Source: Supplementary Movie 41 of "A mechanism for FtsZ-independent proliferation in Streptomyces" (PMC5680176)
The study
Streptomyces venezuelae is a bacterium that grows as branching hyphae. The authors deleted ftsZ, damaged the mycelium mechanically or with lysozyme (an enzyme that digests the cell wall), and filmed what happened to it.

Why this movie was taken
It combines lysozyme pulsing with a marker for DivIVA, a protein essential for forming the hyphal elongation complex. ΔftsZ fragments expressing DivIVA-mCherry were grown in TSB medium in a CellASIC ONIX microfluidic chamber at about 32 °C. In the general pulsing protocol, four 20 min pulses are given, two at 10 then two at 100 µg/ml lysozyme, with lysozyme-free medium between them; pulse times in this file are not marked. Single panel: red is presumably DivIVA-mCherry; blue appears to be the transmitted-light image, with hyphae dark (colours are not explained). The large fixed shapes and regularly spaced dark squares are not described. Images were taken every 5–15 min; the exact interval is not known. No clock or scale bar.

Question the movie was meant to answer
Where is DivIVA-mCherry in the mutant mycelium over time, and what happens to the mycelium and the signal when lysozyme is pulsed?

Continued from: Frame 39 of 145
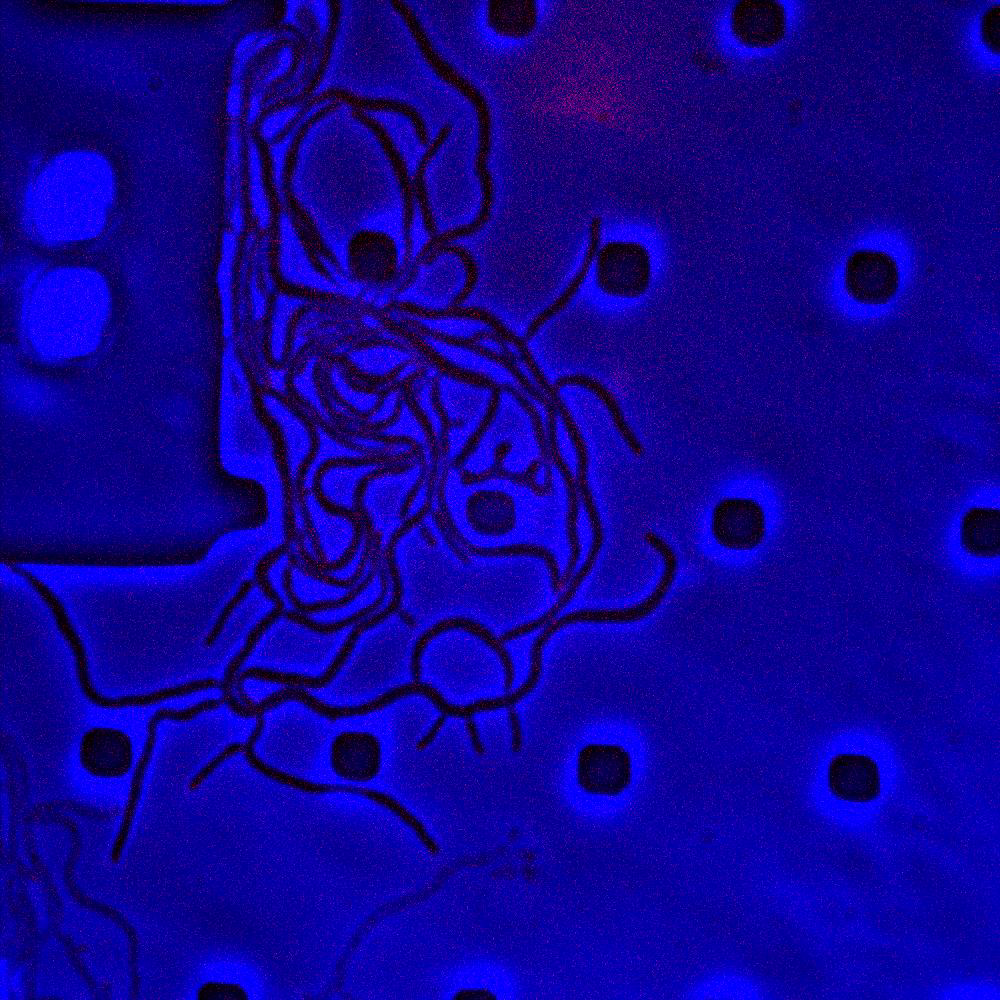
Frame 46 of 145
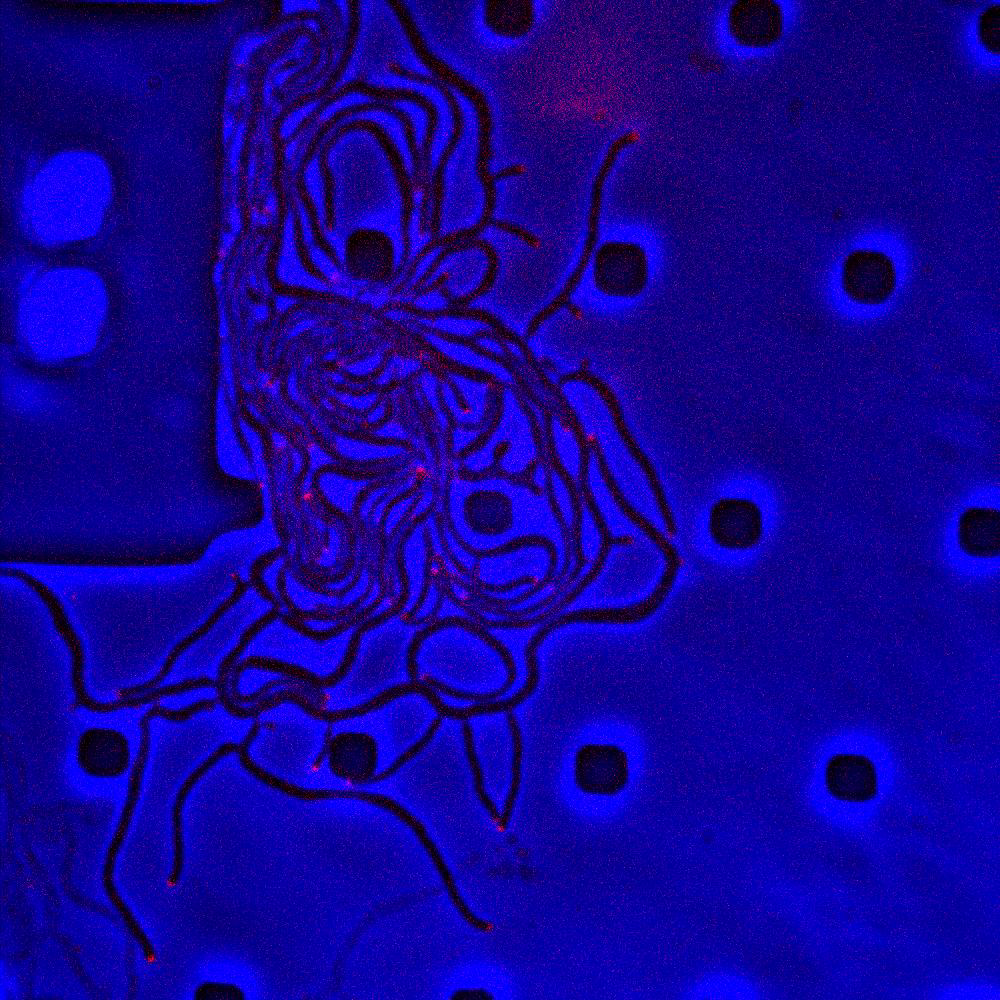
The surviving fragments are turning their network of active tips into dense mycelium, still without visible lysozyme damage. Free tips gained roughly eight to ten hyphal widths, while new DivIVA-marked side branches emerged from the uppermost hypha and the hypha passing the nearby pillar. Inside the colony, new hyphae pack in parallel loops, probably because neighbours and pillars deflect their tips. The curled outer hypha grew back toward the colony, its focus still leading. Two lower branches converged until their ends touched; only one focus is distinct there, but contact alone does not show fusion.

DivIVA-mCherry foci reappeared together across the field while growth continued steadily, confirming that their last disappearance was optical. A few weak spots also returned within the lysed edge fragment, so some DivIVA may remain attached to its membrane or wall remains, without supporting growth. Those outlines are now fainter, perhaps through further breakdown of the shells. The crowded end stays dark, still and without clear foci.

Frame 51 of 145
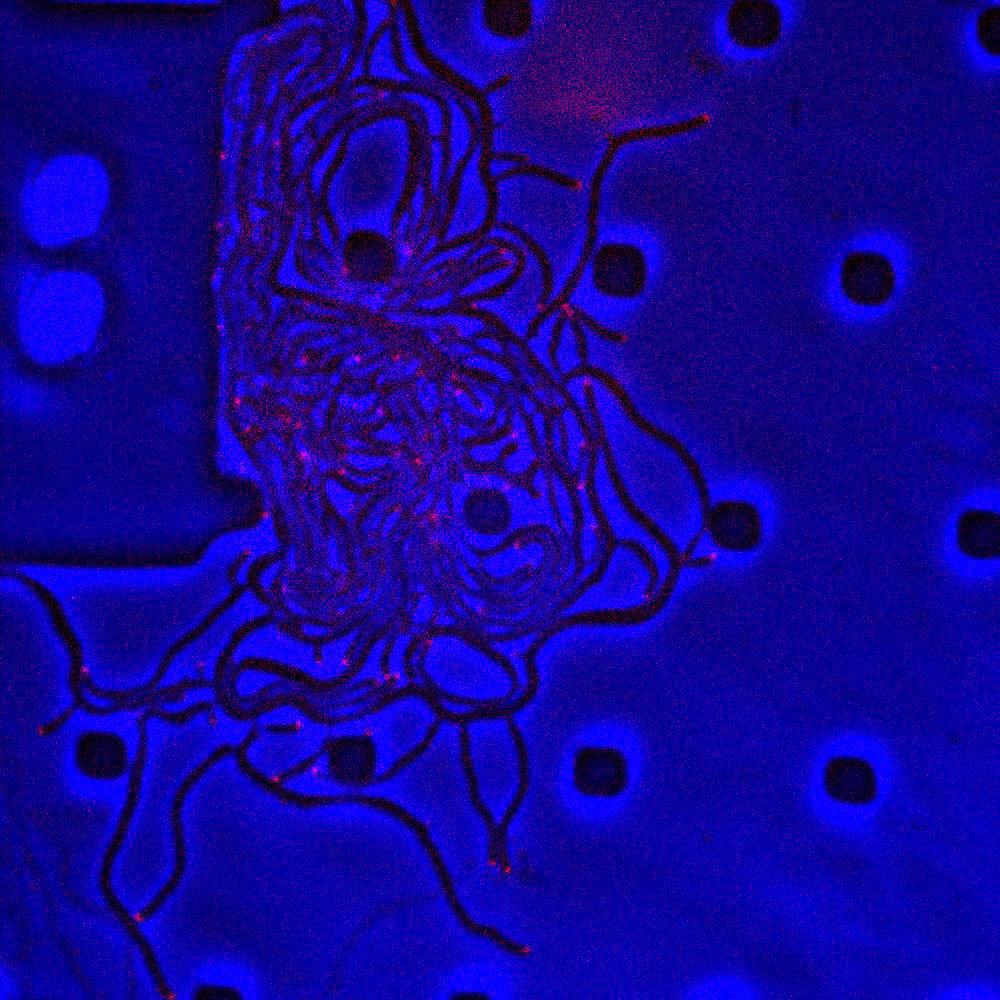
The surviving mycelium keeps adding tips and is now pushing against itself. Free tips of the upper hyphae gained up to about seven hyphal widths, those of the lower hyphae about four, and the colony interior filled with more packed hyphae, many carrying DivIVA-mCherry foci. Some of that increase is imaging, since foci again dimmed and recovered together while growth continued.

The lower hyphae, which come from the formerly unbranched fragment, nearly paused at the start of the interval: their tips gained well under one width per frame for about two frames, then recovered their earlier pace. The outermost upper hypha, from the central fragment, did not slow. A brief stress that one fragment felt more strongly would fit, but its cause is not shown.

The two lower branches whose ends had met now continue side by side, each with its own focus. They touched without losing their separate polarity complexes, so fusion is unlikely.

Along the colony's outer edge, a hypha whose tip ran into its neighbour bowed outward until it touched a pillar. Its tip was probably held up while extension continued, bending the flexible older shaft. A DivIVA-marked tip then appeared beyond the crossing, either that same tip slipping past or a new branch. Nearby, a bud became a hypha that reached the opposing branch.

The lysed outlines keep fading. No survivor bulges or empties, so lysozyme damage remains unseen in them.

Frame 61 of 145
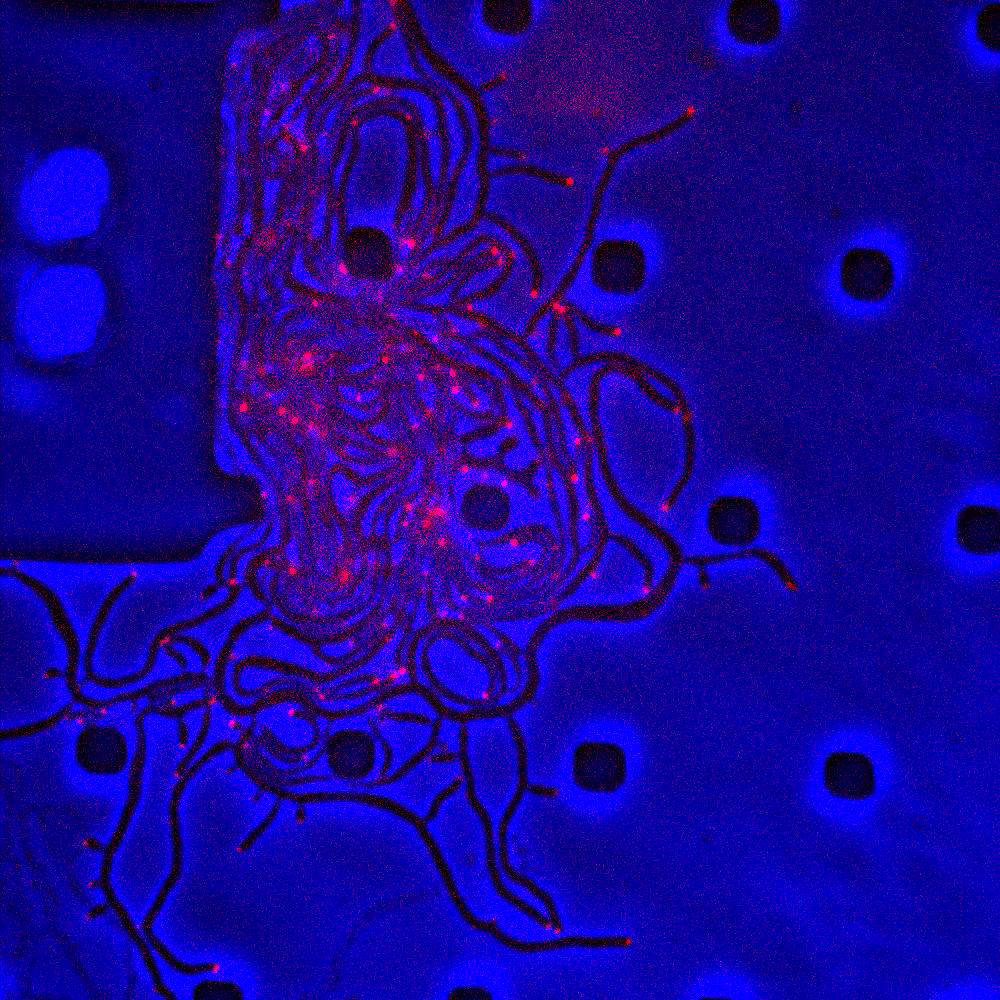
Growth has now stopped in the surviving mycelium, one fragment after the other. The outer upper hyphae, which grew from the central fragment, stalled within about a frame of the last note, and the longest later drew back by about one hyphal width, also shortening between its branch point and elbow, which suggests falling turgor relaxing an elastic wall. The lower hyphae, from the formerly unbranched fragment, kept extending, the leading one by nine to ten widths, and put out many short DivIVA-marked buds before stopping together late in the interval. The staggered arrest suggests that each fragment failed on its own.

DivIVA-mCherry accumulates at arrested tips. In the same frames, the stalled upper tips came to shine clearly brighter than the still-growing lower tip, although they had been similar while all were growing, so a focus or exposure change alone does not explain it. Clustering alone again does not drive elongation. Lysozyme damage, an osmotic change at a medium switch, or energy loss could explain the arrest. The edge fragment also arrested before lysing, but these hyphae remain dark, without visible bulging.

The arched hypha has sprung free of its neighbour and the pillar, ending in its own focus. This settles my earlier uncertainty: the tip beyond the crossing was the neighbour's new branch.

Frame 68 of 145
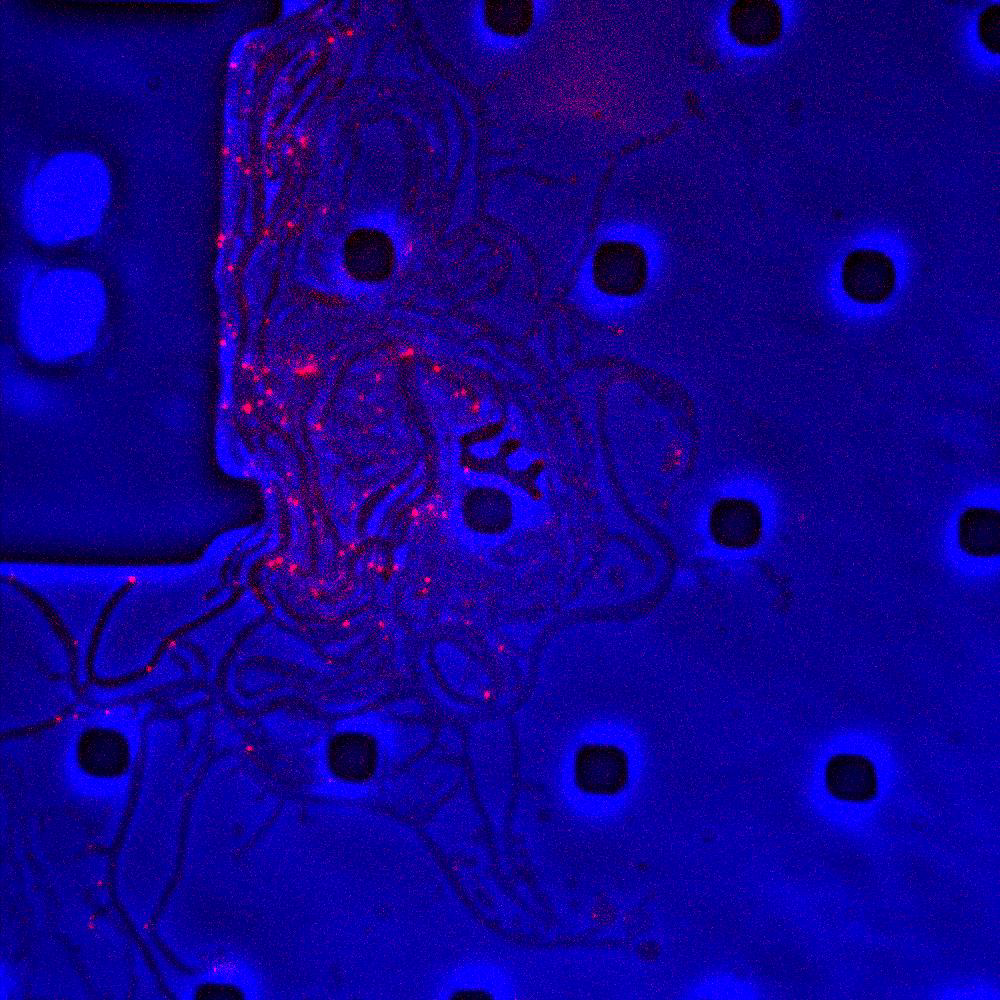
The arrested mycelium has now lysed in two steps that follow its origins. The upper hyphae and part of the colony interior, mostly grown from the central fragment, paled first over two or three frames. The lower network, grown from the formerly unbranched fragment, stayed dark for several frames more, then almost all of it emptied within one frame, leaving faint wall outlines. A connected network with few tight barriers could drain this way. Small remnants lie around the leading tips of both networks and may be expelled cytoplasm, perhaps from breaches there. Arrest preceding collapse again points to early damage, and lysozyme is the likely cause, though pulse times are unmarked.

Some pieces remain dark: hyphae along the chamber wall, part of the core, branched hyphae just below the wall, and the crowded end beside its pillar. The crowded end stayed dark as its surroundings emptied, so it was probably already cut off by a membrane, or resealed near its many branches. Sharp DivIVA-mCherry foci persist mainly among the dark hyphae, while most drained tips lost theirs after arrest. No regrowth is visible, so survival is unproven.

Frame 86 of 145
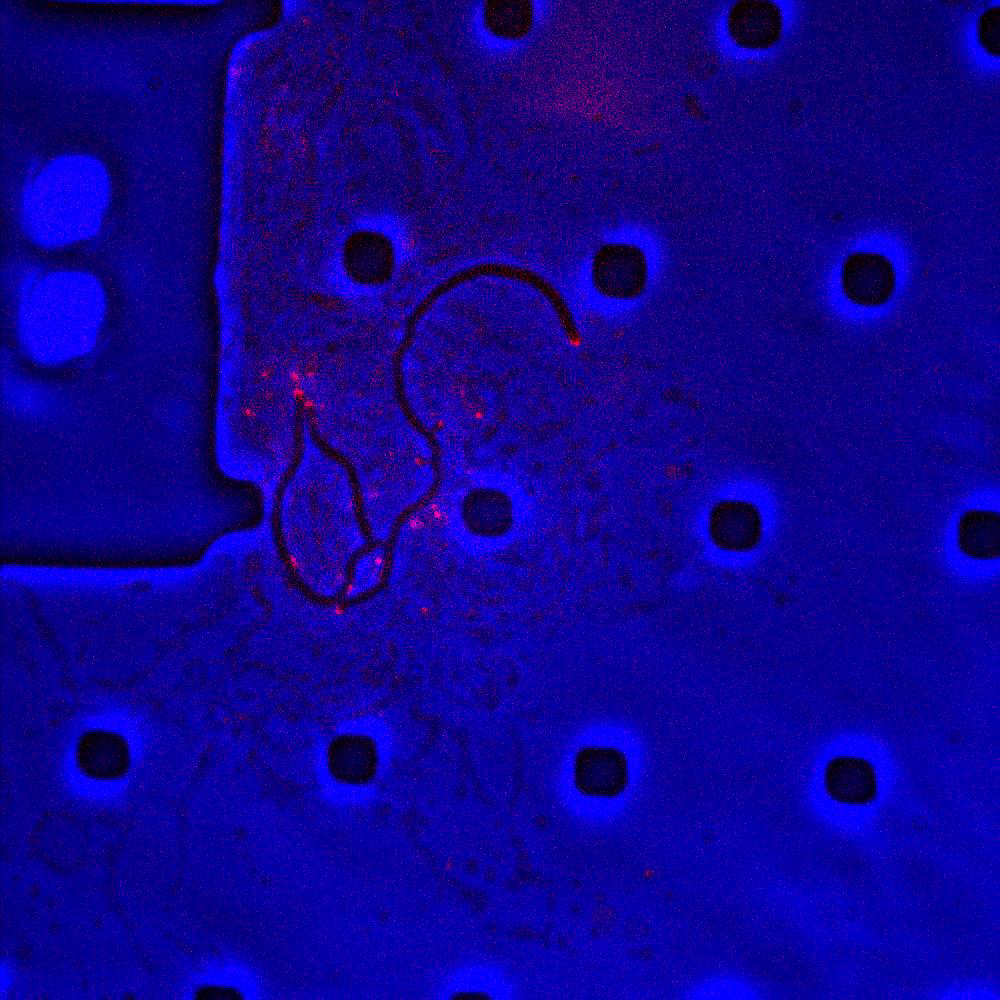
Lysis has spared one short branched piece of the colony core, and that piece is now rebuilding a mycelium, so one survivor has proved viable. The dark hyphae along the chamber wall and just below it drained soon after the last note. The survivor kept its contrast and its upper tip soon advanced, eventually by over twenty hyphal widths, with DivIVA-mCherry leading at the apex. Other ends and a new side branch also extended. A blunt lower stub, apparently the end left where its hypha drained farther along, sat still for about ten frames before it began growing. A DivIVA-marked bud may now be forming on the main shaft.

The survivor must have been sealed off from its drained neighbours without FtsZ. An abrupt dark end beside drained hypha fits a membrane barrier; such cross-membranes are abundant in an ftsZ mutant of S. coelicolor, and some in that species block cytoplasmic protein (PMC4909990). Resealing at a damage site would look the same here. The crowded end stayed dark but never regrew, then vanished within one frame, probably by lysis, so early isolation did not ensure survival. Static foci among the fading wall remains produced no growth, again showing that DivIVA needs a live, intact compartment.

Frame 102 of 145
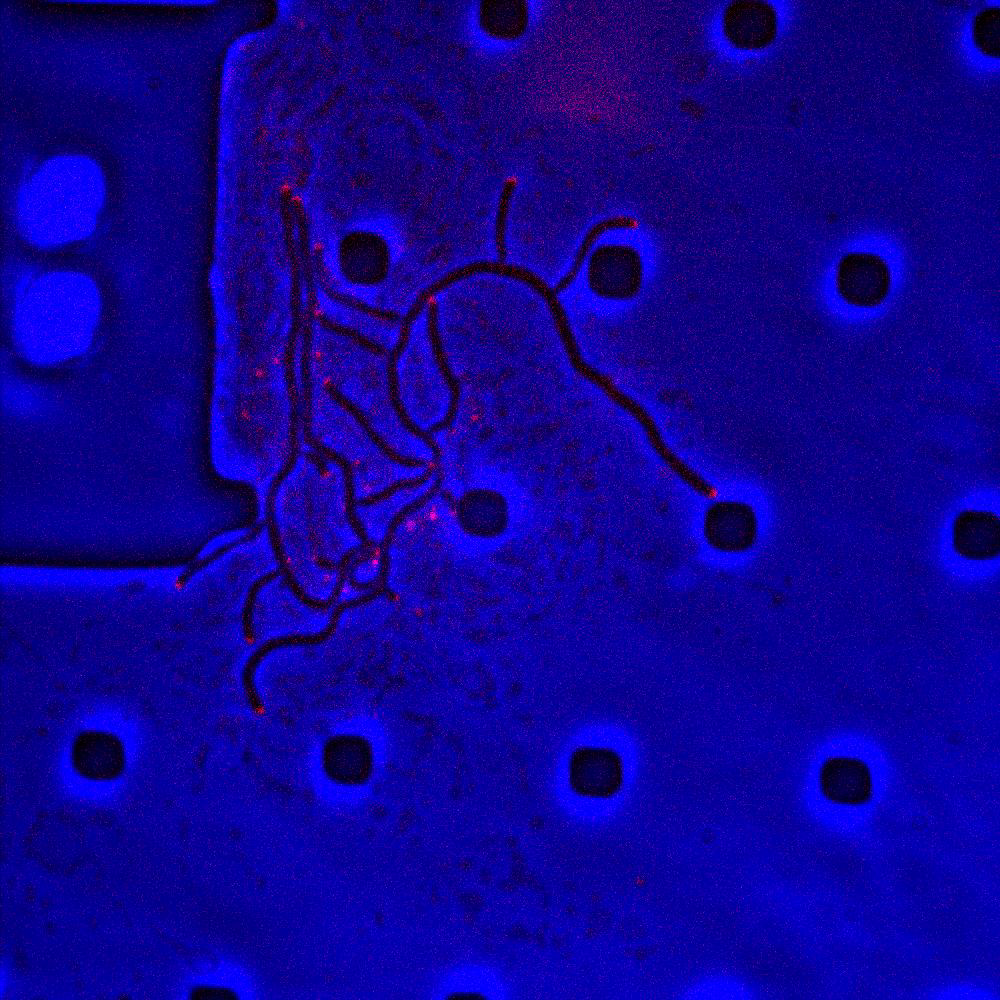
The lone survivor has moved from regrowth at its old ends to building a new branching mycelium, going from a handful of growing tips to more than a dozen. Two DivIVA-mCherry foci beside the main shaft soon led side branches, confirming the bud suspected earlier. Branches then emerged farther along, including on the arch laid down during recovery, always well behind the leading tip. So the rebuilt wall can itself host new polarity sites.

The leading apex and the paired tips beside the chamber wall each gained roughly 15 to 20 hyphal widths, and the lower stub is now a long hypha. Compact DivIVA foci mark nearly all clear tips, so recovery looks like ordinary polarized growth without FtsZ. By contrast, several foci among the drained remains stayed put and produced nothing.

One inner branch ran into the main shaft, but contact does not show fusion. No hypha bulges or pales, so any lysozyme still present is probably too weak to breach this piece.

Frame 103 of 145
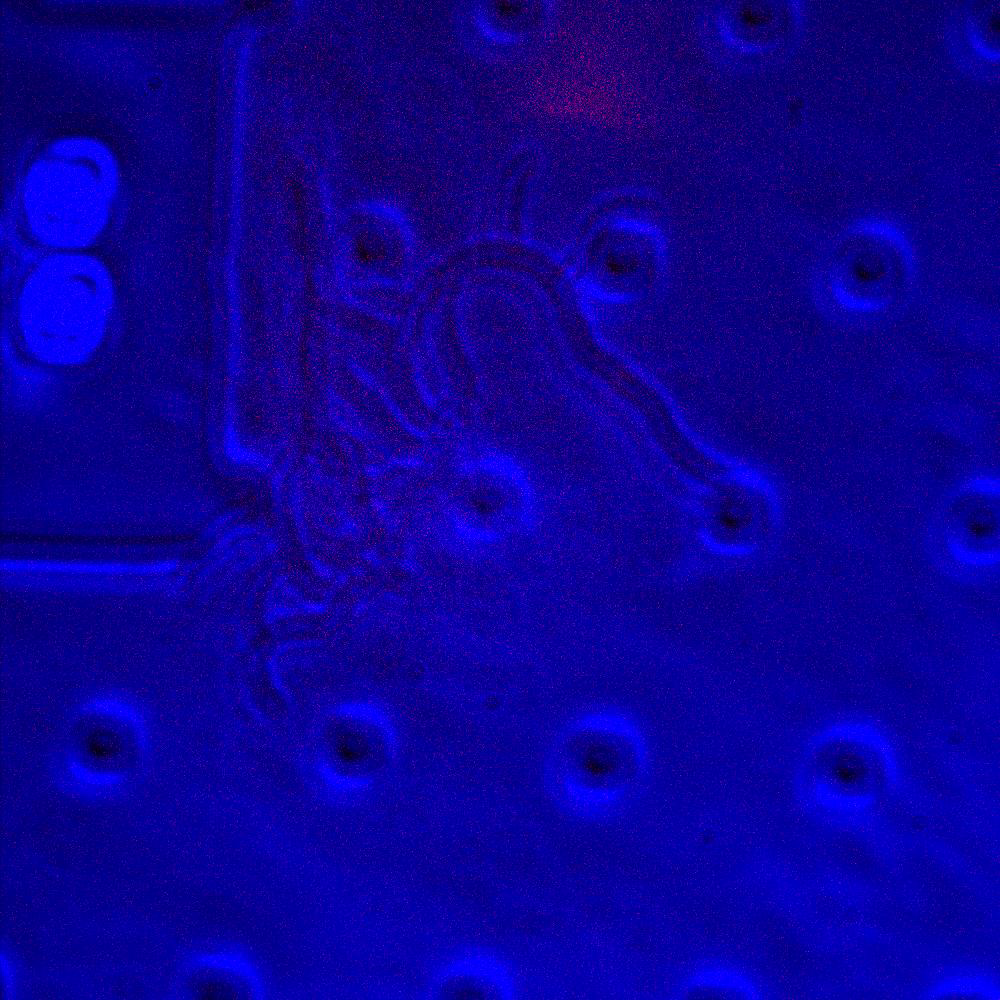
The survivor probably did not change much in this single interval, and no biological event can be read from it. The fixed pillars and chamber wall blurred along with the hyphae, so the loss of sharp DivIVA-mCherry foci reflects a focus shift rather than dispersal of the polarity complex.

The rebuilt mycelium keeps its layout: the arch, its upper side branches, the long leading hypha reaching toward its pillar and the hyphae beside the chamber wall can still be traced. The leading hypha keeps strong contrast, which argues against it having emptied as the earlier networks did, when only faint outlines remained. The crowded core and finer branches are too blurred to exclude local damage, and tip growth cannot be measured. A pressure change at a medium switch could have moved the focus, but that is a guess and not evidence of a lysozyme pulse.

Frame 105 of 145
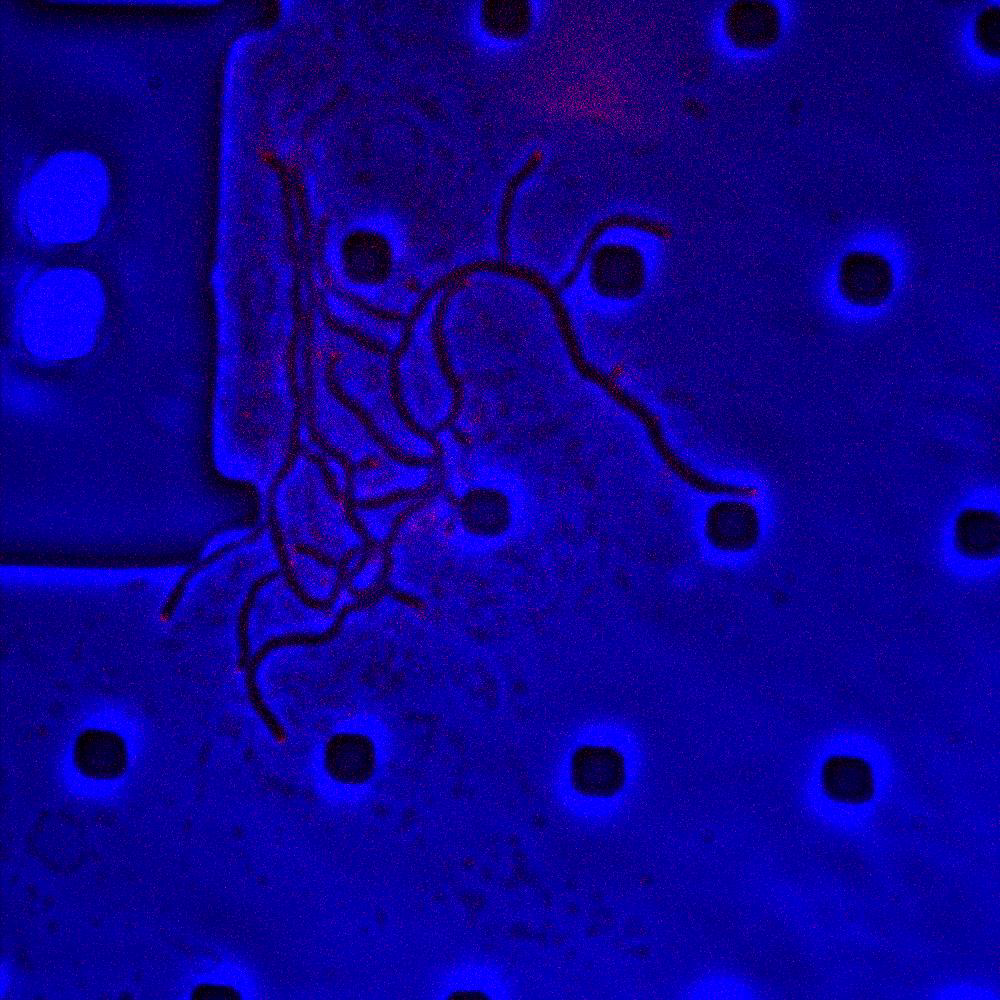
The survivor came through the focus shift intact and is still polarized. As focus returned, its hyphae were evenly dark out to their ends, including the finer branches and crowded core that could not be judged before. I see no emptied stretch or bulge, so any lysozyme present has not breached this connected piece.

DivIVA-mCherry again forms compact foci at most clear tips: the leading hypha, both outer branches of the arch, and the ends beside and below the chamber wall. This confirms that the polarity complexes had blurred rather than dispersed.

Relative to the pillars, the leading tip has moved along the edge of its pillar, and the lowest tip also seems slightly farther out. Both fit continued apical growth, though the blurred start makes rates unreliable. Well behind the leading apex, a DivIVA focus sits on a short projection from the shaft, probably a young branch. Scattered foci among the old wall remains still lead no visible growth.

